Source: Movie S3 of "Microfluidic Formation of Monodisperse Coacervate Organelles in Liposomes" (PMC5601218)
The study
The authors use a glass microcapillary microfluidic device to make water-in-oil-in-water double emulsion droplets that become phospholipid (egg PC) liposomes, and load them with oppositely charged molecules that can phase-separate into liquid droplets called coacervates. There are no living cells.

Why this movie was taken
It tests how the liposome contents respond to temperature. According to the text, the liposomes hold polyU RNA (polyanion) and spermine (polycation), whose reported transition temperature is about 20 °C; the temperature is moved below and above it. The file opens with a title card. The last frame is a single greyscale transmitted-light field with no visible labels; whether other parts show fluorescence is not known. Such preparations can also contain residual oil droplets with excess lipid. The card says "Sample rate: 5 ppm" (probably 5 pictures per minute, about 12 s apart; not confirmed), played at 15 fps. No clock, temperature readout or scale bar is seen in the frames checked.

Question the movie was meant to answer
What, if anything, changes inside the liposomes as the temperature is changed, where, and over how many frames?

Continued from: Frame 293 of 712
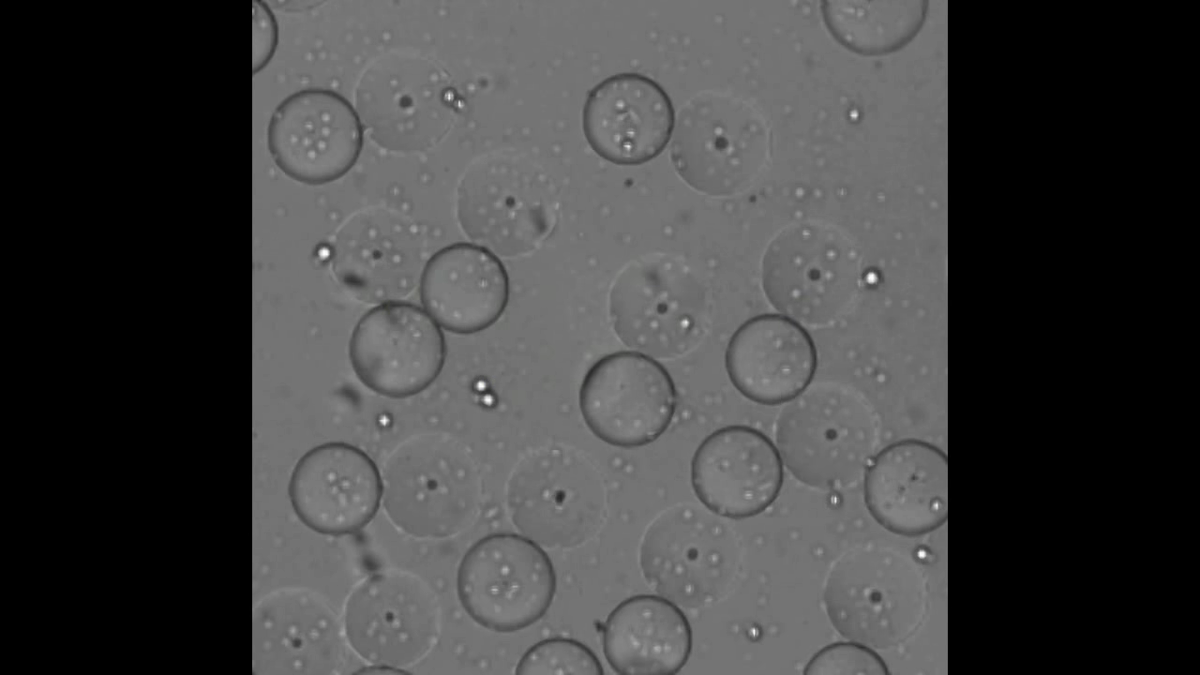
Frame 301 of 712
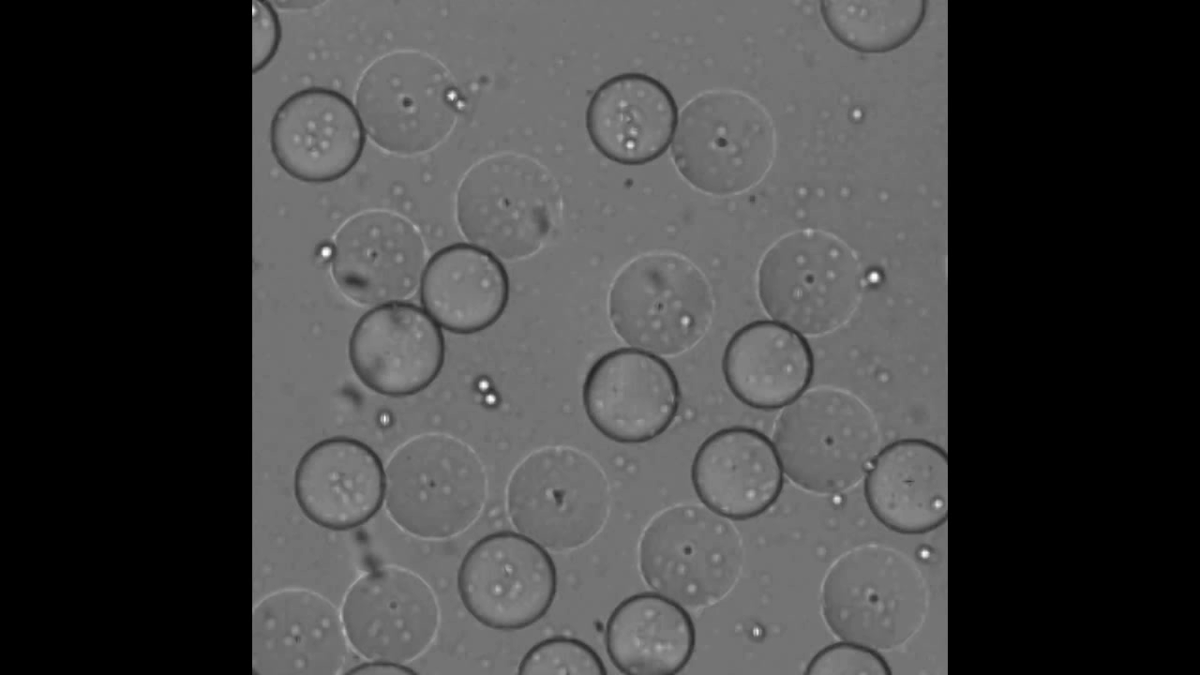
The RNA–spermine phase is probably now remixing with the lumen: in nearly every liposome whose body can be read the coacervate shrinks, mainly after frame 297, to about 55–75% of its earlier diameter by 301. Below the LCST, the entropy gained by pairing no longer outweighs its cost, so polyU and spermine probably leave the droplet surface and diffuse through the lumen. Liposome diameters hold, so the membranes remain closed while their contents change. Each droplet was only about a thousandth of its liposome's volume, so the released RNA need not visibly alter the lumen.

Focus also shifts, which could exaggerate the shrinkage, but the bodies kept their size through the earlier shift around frame 295 and now shrink unequally. The abrupt onset favours cooling that had lagged over slow dissolution throughout.

The lower-centre coacervate shrinks along with its neighbours. The angular piece that seems to be left there is the fixed dark mark, so it is no evidence for an aggregate that resists cooling.

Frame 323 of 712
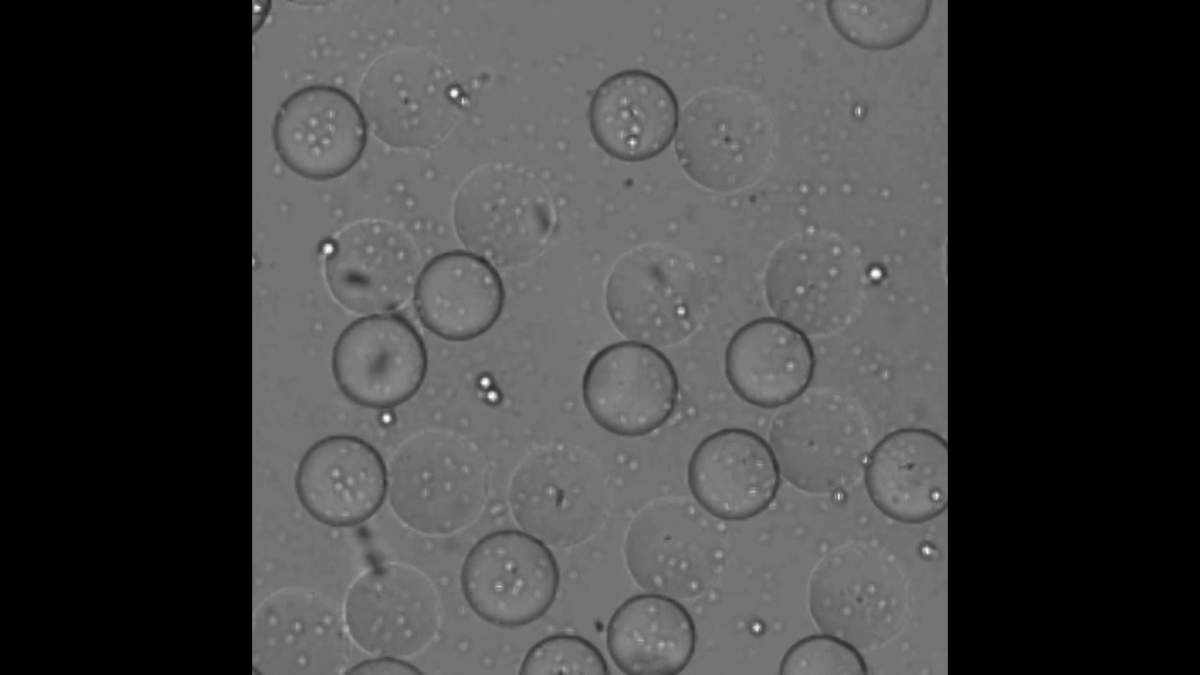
The polyU–spermine coacervates are almost completely gone, so remixing with the lumen has run close to its end. Smaller bodies go first: the lower-left liposome's droplet is barely detectable by about frame 308–312, while the larger one in the lower-right liposome is still distinct at 312 and then dwindles to specks. That order fits dissolution from the surface, because a small droplet has less material to lose. Liposome diameters hold, so the RNA probably stays inside, now dispersed.

Focus drift fades the liposome outlines and may hide very small droplets. Yet the outlines at 319–323 are about as faint as they were before frame 293, when every coacervate was plainly visible, so defocus cannot explain the loss. The lower-centre coacervate has gone as well, by about frame 311; only the fixed dark mark is left in its place. The few fine specks in other lumens could be last undissolved droplets, impurities once embedded in the coacervate, or surface material. The oil droplets keep their size, as expected if they do not take part in this transition.

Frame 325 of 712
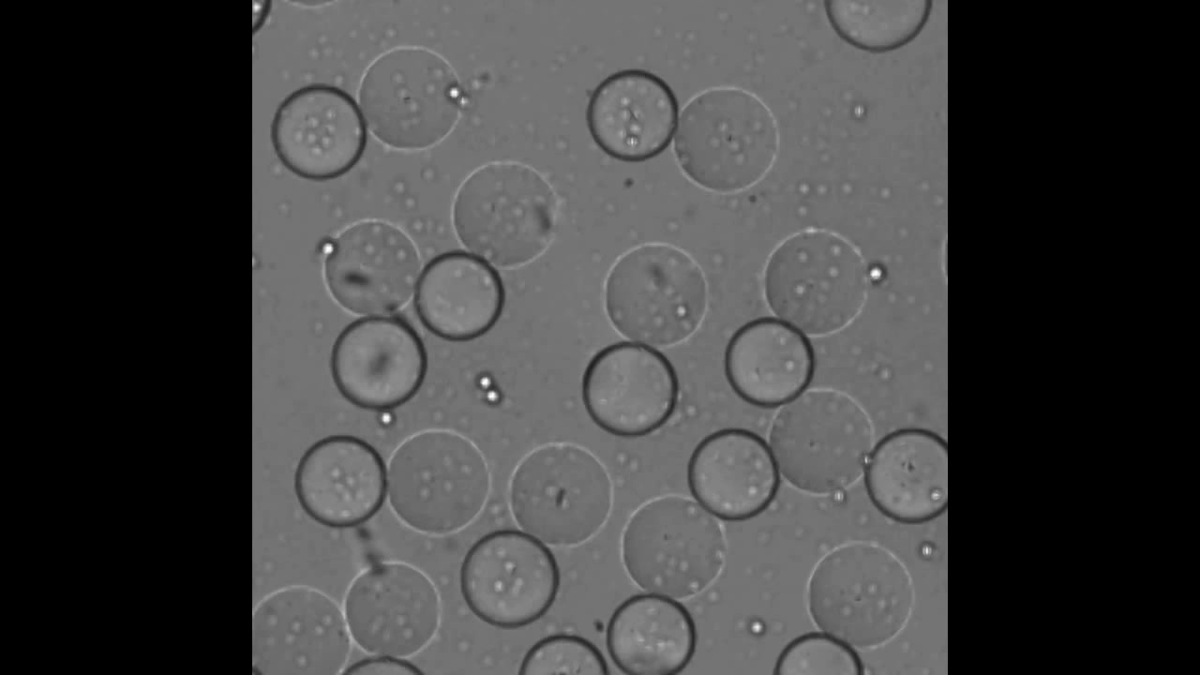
The liposomes stay in the remixed state, with no coacervate regrowing and no further dissolution that can be separated from a focus jump between frames 323 and 325. The change of focus is useful as a control. Every membrane outline returns at once as a smooth ring of unchanged diameter, so the earlier fading was optical and the vesicles never opened or swelled. Yet the compact bodies that sat at the centre of these lumens do not return with the outlines, so their loss was probably real: polyU and spermine are now dispersed inside closed membranes.

The dark streak in the lower-centre liposome looks the same in both focal planes and has kept one place in the image while the liposome drifted, so it is dirt in the optical path rather than undissolved material. The few fine specks left in other lumens remain ambiguous, as does any undissolved droplet too small to resolve. Rewarming will be the real test of reversibility.

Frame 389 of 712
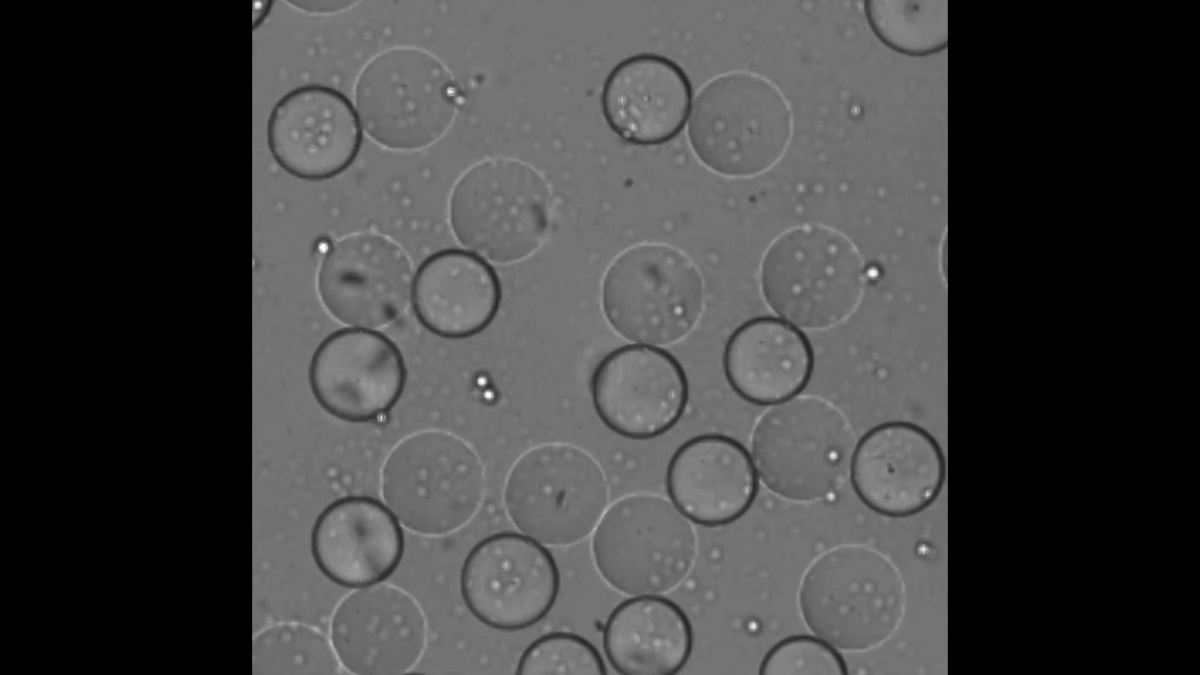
The polyU and spermine stay remixed: no lumen regrows a coacervate during these 64 frames, about 6 to 13 minutes depending on whether each 12-second picture is held for two frames or one. That suggests the sample is still below the LCST, and that the loss of droplets was a lasting phase change rather than a passing focus effect. The lower-centre lumen holds nothing but the fixed dark streak, which stays put while the liposome shifts slightly around it. In the upper-right liposome, fine specks travel with the drifting vesicle, so they are probably enclosed residue rather than surface material.

The membranes stay intact while neighbours rearrange. The left-hand oil droplet rolls around its liposome to bridge it to the one below, leaving pale spots behind, which again places them on the chamber. Two liposomes below the centre come into contact without fusing, as expected of closed bilayers that keep separate contents. Oil and liposomes hold their diameters.

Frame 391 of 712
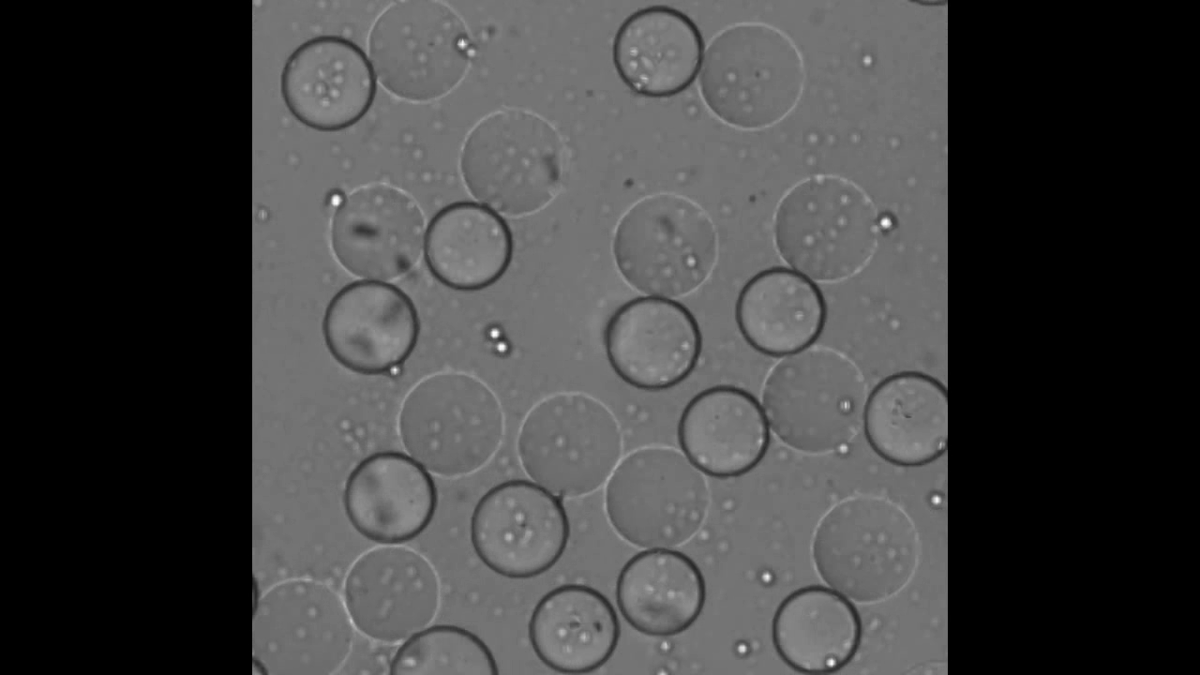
The polyU and spermine remain remixed: no lumen has regrown a coacervate, and every membrane stays closed at its earlier diameter. The sample jumps between these frames, liposomes, oil and pale chamber spots moving together by about half a liposome's width, which fits a stage move or a break in the recording rather than flow.

That jump tests what lies inside the liposomes. The dark streak over the lower-centre liposome does not go with it: the lumen is now clear near its centre, while the streak keeps its place in the image and falls on the contact with an oil droplet. A second dark mark beside the lowest oil droplets behaves the same way. Both are therefore dirt in the optical path, and dissolution in that liposome is complete as far as can be resolved. Fine specks in the upper-right liposome do travel with it, so enclosed residue remains possible.

The left-hand liposome–oil chain also shifts relative to the chamber spots, its oil droplet most of all, without fusing. A missing interval could explain that, so rates should not be measured across this jump.

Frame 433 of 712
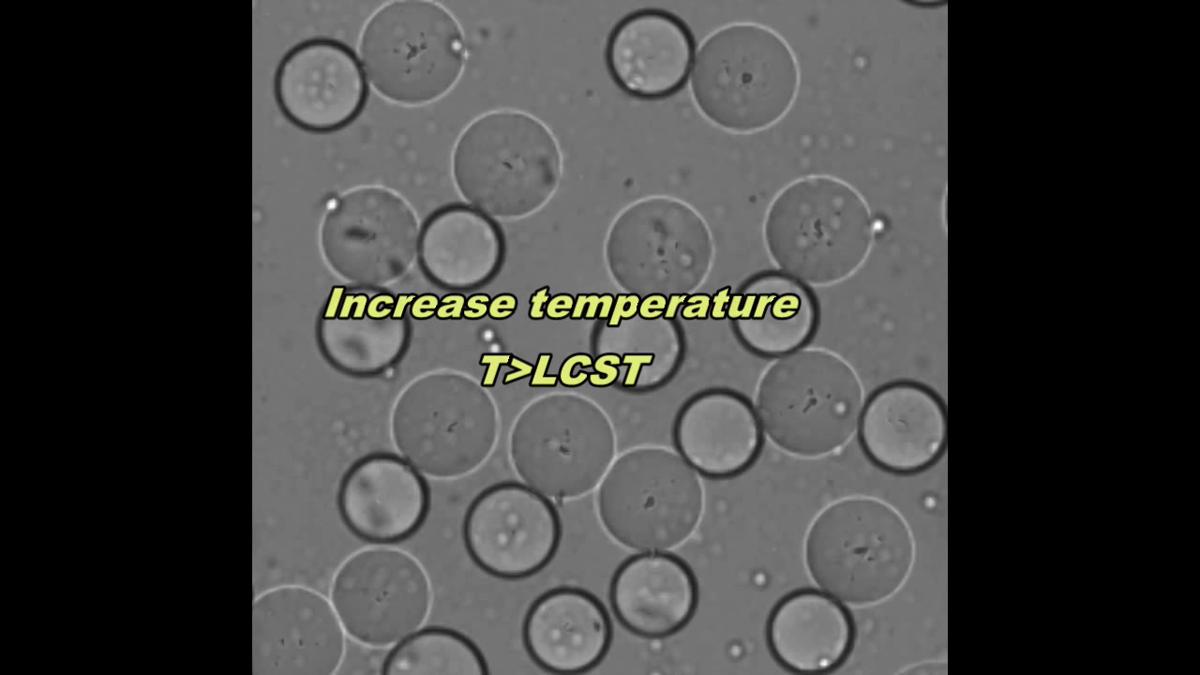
The polyU and spermine are demixing again, so the phase change reverses inside intact liposomes. The authors' caption, faint from about frame 401, announces warming above the LCST, where the entropy gained by releasing ions and water probably favours pairing once more, and RNA-rich droplets nucleate in lumens that had looked almost clear. Isolated dark specks grow in a few liposomes by about frame 405, become several per liposome by 412–426, and by 433 gather near most centres. New droplets probably form throughout the lumen and become visible as they grow, sink and roll to the low point. In the upper-right liposome, scattered specks already condense into one main body, while others hold irregular clusters, probably droplets touching but not yet fused. The lower-left liposomes lag, with fewer, smaller specks.

Focus also drifts, sharpening the membranes, but it cannot explain specks that multiply and regroup within lumens while oil droplets gain none. Liposome diameters hold, so the RNA evidently stayed inside. Irregular clusters arising afresh from clear lumens show that such shapes can be unfused coacervate droplets and need not be aggregates.

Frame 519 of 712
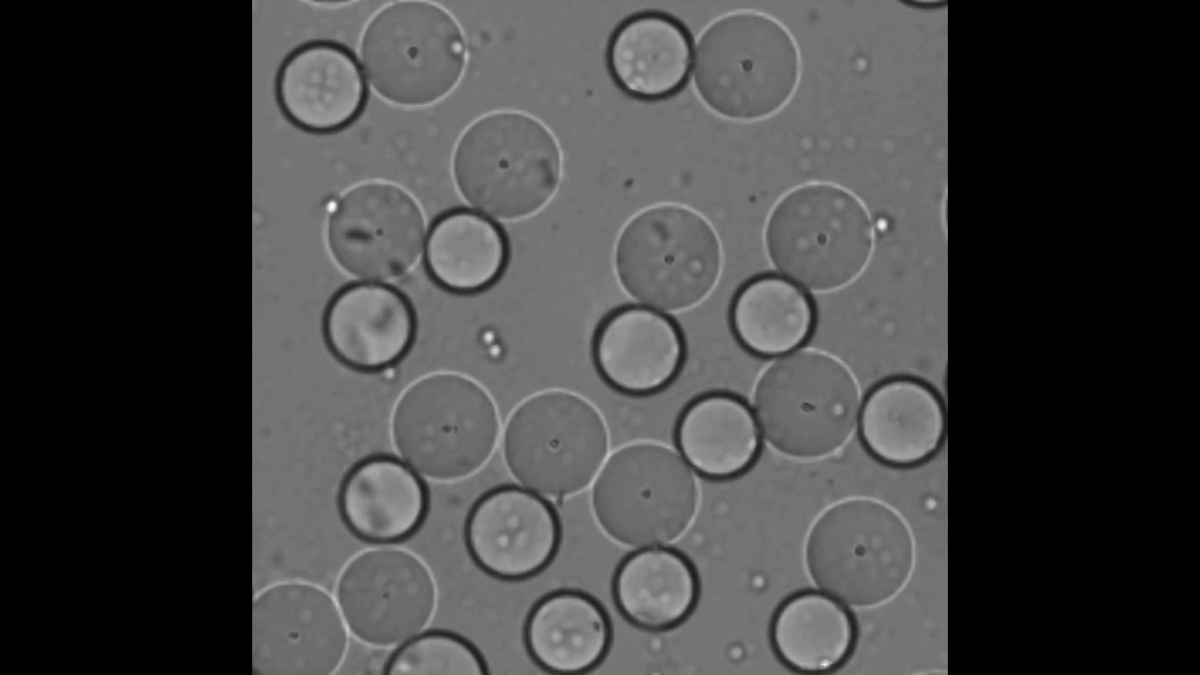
The reformed polyU–spermine phase coarsens until nearly every liposome again holds one main coacervate near its centre, the end point seen before cooling. Droplets probably settle to the low point, touch and fuse, and surface tension rounds the product. The pace differs: the lower-right liposome's cluster is a single body by about frame 462, while the central one of the three touching liposomes gathers a main body by then, still shows a satellite at 476, and looks single by 505. Its left-hand neighbour still has an irregular body with small satellites at 519, perhaps because fusion is slow or contacts are rare.

The two lower-left liposomes finish with smaller bodies, possibly because they encapsulated less RNA or spermine. Touching liposomes keep their outlines and separate coacervates, so coarsening stops at the membrane. As the left-hand liposome drifts, its coacervate stays near its centre while a dark smudge does not follow, which suggests dirt outside the vesicle. Liposome diameters hold, supporting retention of the contents through the cycle.

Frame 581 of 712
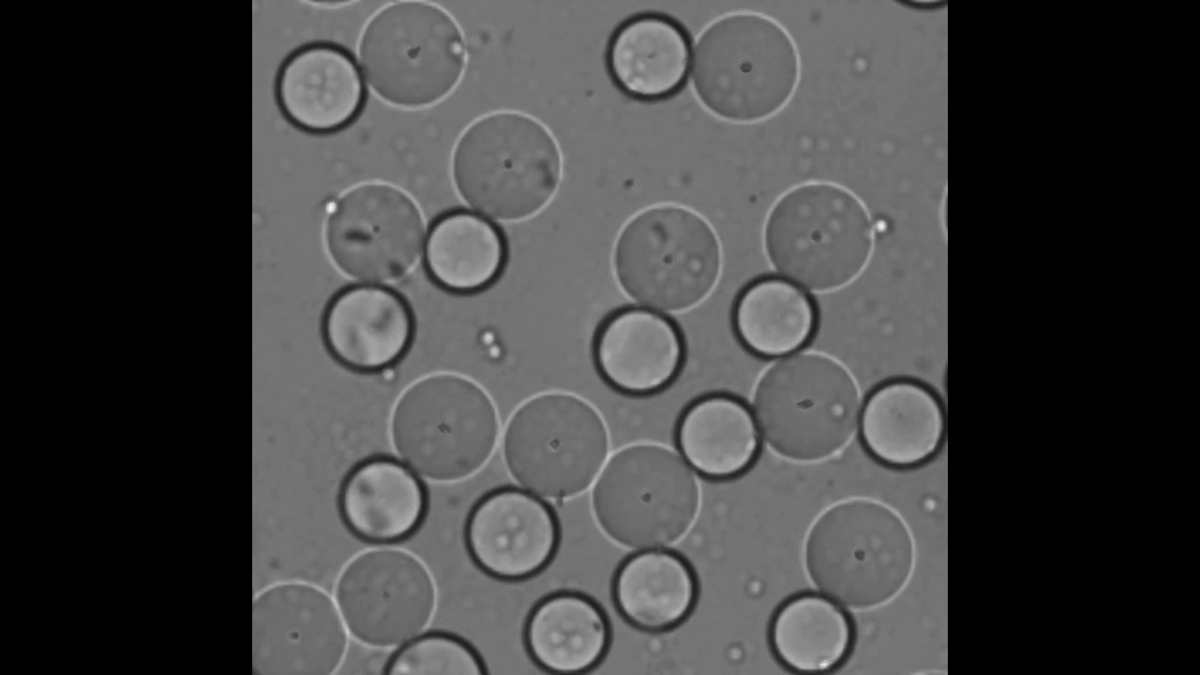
The polyU–spermine phase stays demixed, with one main coacervate of roughly constant size near the centre of almost every liposome. No droplet dissolves and no new crop appears, so the sample is probably still above its transition, with nearly all the condensable RNA already gathered.

What remains unfinished is rounding. The liposome wedged between three oil droplets holds a body that looks elongated, then triangular, then diamond-shaped, without growing or settling into a sphere. It is probably a few touching droplets that tumble and rearrange under Brownian motion or weak convection. The left-hand member of the touching trio also keeps an irregular body, while the lower-right coacervate stays compact. My last note therefore made fusion and rounding sound too general: some droplets apparently stick without merging, perhaps because they are viscous or carry lipid on their surfaces.

The membranes hold their diameters, and touching liposomes still keep separate coacervates.

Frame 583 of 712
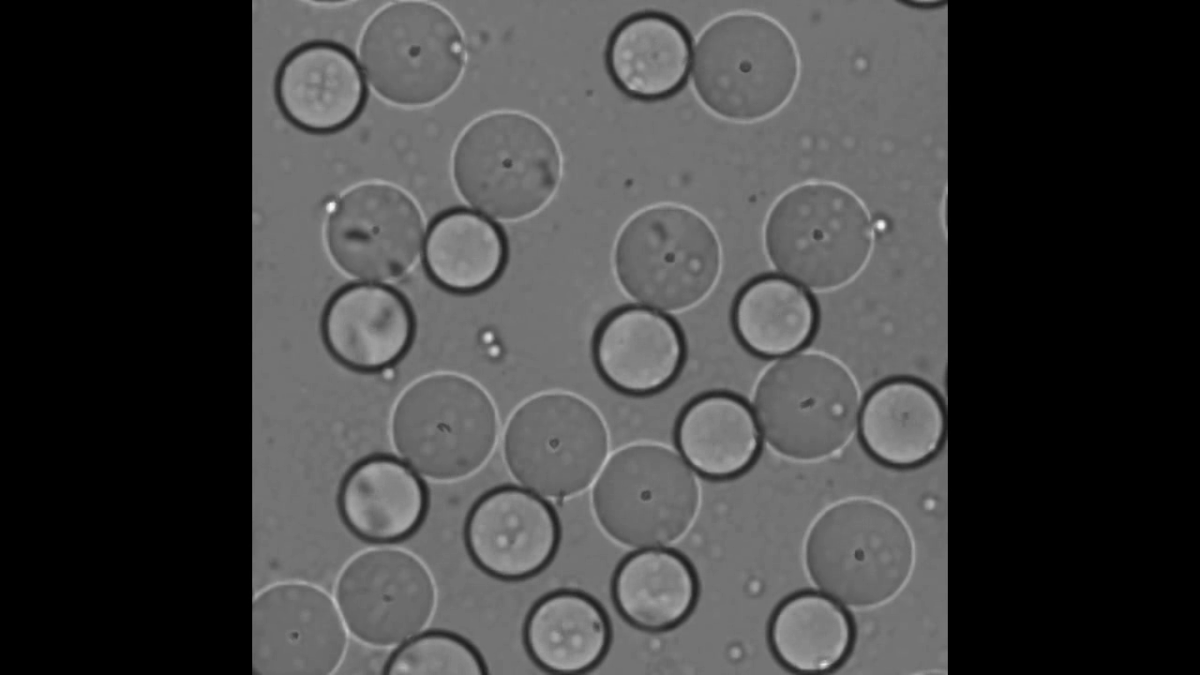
The polyU-spermine phase remains demixed: every liposome keeps its coacervate near the centre at about the same size, with no dissolution and no new droplets. Two frames, at most about 24 s, are too short to judge a new temperature step.

The irregular bodies keep changing outline. The coacervate in the liposome wedged between three oil droplets goes from diamond-shaped to a tilted rod, and the body in the left-hand member of the touching trio now looks like a small hook. Returning to an elongated form without growing or rounding fits a cluster of stuck droplets tumbling at the bottom of the lumen, seen from changing angles, rather than steady fusion. A few other bodies, such as the upper-left one, look slightly rounder, but a small focus change or rotation could explain that. The membranes hold their diameters and contacts.

